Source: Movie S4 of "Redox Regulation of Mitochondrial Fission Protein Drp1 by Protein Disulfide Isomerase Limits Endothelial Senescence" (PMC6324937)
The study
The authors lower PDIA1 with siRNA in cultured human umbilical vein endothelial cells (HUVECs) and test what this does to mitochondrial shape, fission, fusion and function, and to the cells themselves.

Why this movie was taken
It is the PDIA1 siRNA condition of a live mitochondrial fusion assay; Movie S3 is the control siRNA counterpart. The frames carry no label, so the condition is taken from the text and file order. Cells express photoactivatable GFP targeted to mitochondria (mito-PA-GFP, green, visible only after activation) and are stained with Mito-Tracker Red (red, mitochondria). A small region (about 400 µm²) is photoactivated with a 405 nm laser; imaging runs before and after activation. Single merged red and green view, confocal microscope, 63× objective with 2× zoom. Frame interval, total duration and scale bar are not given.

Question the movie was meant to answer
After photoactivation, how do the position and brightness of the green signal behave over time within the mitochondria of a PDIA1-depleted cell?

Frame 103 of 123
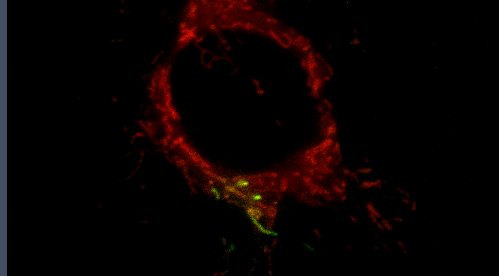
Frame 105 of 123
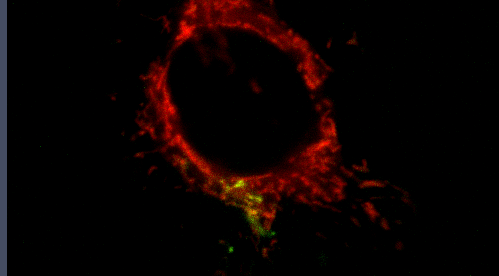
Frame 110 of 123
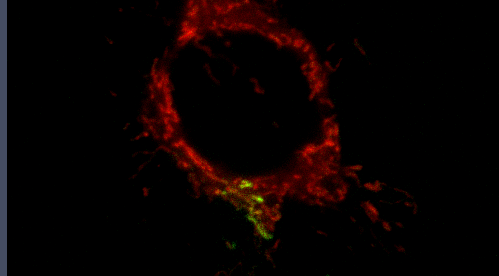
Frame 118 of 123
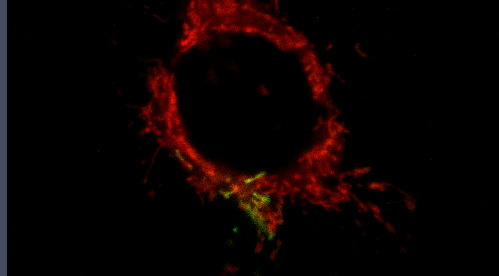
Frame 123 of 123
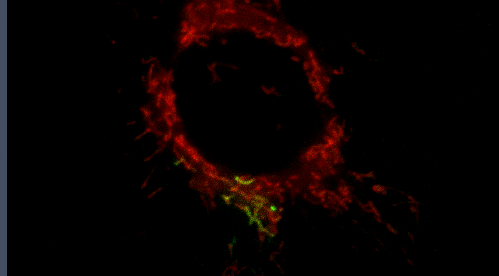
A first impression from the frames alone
Two threads come tip to tip just before the long one breaks; its far part stays with the second thread's side and the remnant recoils into a knob. Seen: at frame 98 the hooked tip of the second thread lies almost against a branch of the long mitochondrion, with both in focus. By frame 102 the long thread has lost its branched end. A small looped set of threads lies on the second thread's side, and the remnant is about half as long with a rounded terminal knob. By frame 123 the remnant looks thin and branched again. Notes 16-18 cover the breakage, shortening and possible network, but not the close approach beforehand. Established: mitochondria can make transient contacts and fusions, and fission can follow contact with other organelles. Inference: the contact may have been a brief fusion or mechanical coupling, followed by a cut at another site, so that a piece changed hands. Recoil and a terminal bulb suggest the thread was under tension. This region has little overlap, so it may show fusion and fission in this depleted cell better than the crowded patch does. Frames 99-101 were not shown, so chance overlap remains possible.

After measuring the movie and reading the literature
A stretched mitochondrion snaps; touching it was not enough
In one cell with lowered PDIA1, a thin mitochondrial thread touched its neighbour in the image without breaking, and about two and a half minutes later, with no visible contact, it was drawn straight towards a different neighbour and snapped within about 20 seconds.

This is one event in one PDIA1-depleted cell, filmed in one plane every 10 s. No test of height, matrix exchange, Drp1 or force can be run on it, so the cause is inferred.

The first reader saw two threads over the nucleus come almost tip to tip at frame 98, then found the longer one broken at 102. The approach and the breakage are there. The gap at 98 is 6 pixels, about 0.8 um, at every threshold tried, and the threads are not one object. The unseen frames change the story. At 99 the long thread is a straight row of beads aimed at a third mitochondrion, a bright rod on the rim; its free end has jumped 10.1 pixels, against at most 5.8 in the preceding 14 steps. At 100 it is cut and the piece hangs from the rim rod. The remnant moves off about 14 pixels in 30 s and rounds into a knob. Focus is steady. A pull followed by a break is the best reading, about 65%.

Re-checking overturned one of my own statements. The two threads do meet in the image, faintly, at frame 83, 150 s before the break. So the 1 clear contact was not followed promptly by a break, and the break came after a frame without contact. Contact inside an unseen 10 s gap remains possible, and blurred frames such as 92-93 are ambiguous.

Other measures cut against a tidy account. Red signal before and after agrees within 11%, but normal steps are as large as the piece itself, so this does not prove where the piece came from. The second thread's box brightens at 100-101, cause unknown. With the rim masked out, piece and second thread are separate at 100-102, one object at 103-106, separate at 109-114, and weakly one object at 123. "Stays with the second thread's side" is therefore only partly right, and overlap is a serious alternative.

Nothing ties this to PDIA1: a control thread also stretched, with a tail and knob, and relaxed unbroken (1 of 1 seen in Movie S3). The source paper's Fig 3C-D covers only the green patch, and neither its passages nor Fig S2 show these threads. The nearest paper opened, PMC10998583, already describes pulled thin tubules that either disconnect or retract. What is left is a clear single example in an endothelial cell, plus a possible but unproven handover. Fast z-stacks with one thread matrix-labelled would decide it.

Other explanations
1. First reader's: brief fusion or coupling with the second thread at 98, then a cut. For: 6 px gap just before; a real projected contact at 83; the box gain at 100-101; contact within the 10 s gap cannot be excluded. Against: separate at every threshold at 98, the pull is towards the rim rod, and contact at 83 gave no prompt break. About 15%.
2. Focus or height change. For: blur at 105 and 108, and signal steps up to 1179 without any event. Against: steady sharpness at 97-104 and both cut ends sharp at 100-102. About 8% for the break; about 45% for the later joins and for the faint contact at 83.
3. Light damage, depolarisation or pearling without a pull. For: beading and a knob. Against: directed jump of the free end; remnant thin again by 123. About 15%, perhaps combined with a pull.
4. A PDIA1 effect. Untested: one event, one depleted cell, one control cell.

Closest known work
Nearest opened: PMC10998583 (keyword passages), tail-autotomy fission: a pulled thin tubule disconnects, about 6-14% of spontaneous fissions in five cell lines, with DRP1/MFF, and the tubule can also retract unbroken. Same: thin tail, body, break, and the unbroken retreat seen in Movie S3. Left as new: only a single HUVEC example with a bystander contact and a possible later join; no new mechanism.
PMC3359327 (passages): fusion-fission and fission-fusion pairs in HeLa and MEF, fission-fusion most frequent in HeLa (0.41). Same order as the late part here; no tension.
PMC3486901 (passages): tip-to-tip and tip-to-side events; warns that confocal overlay makes false junctions, which applies here.
Abstracts only, not opened: PMC13627768 (pearling), PMC7478960 (KIF5B tubulation), PMC9725753 (ER nodes), PMC11853634 (phototoxic pearl-necklace).

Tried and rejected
My own statement that the threads never touched: withdrawn after frame 83. Signal conservation as proof of where the piece came from: withdrawn, normal steps are as large as the piece. Joins measured without masking the rim: replaced, because at 102 the link ran only through the rim. Defocus as the cause of the break: not supported at 97-104. Rates in control versus depleted cells: not possible from one cell each. S1 and S2 not used for counting. Searches found no report of this exact handover, which is weak evidence since only titles and abstracts were searched.

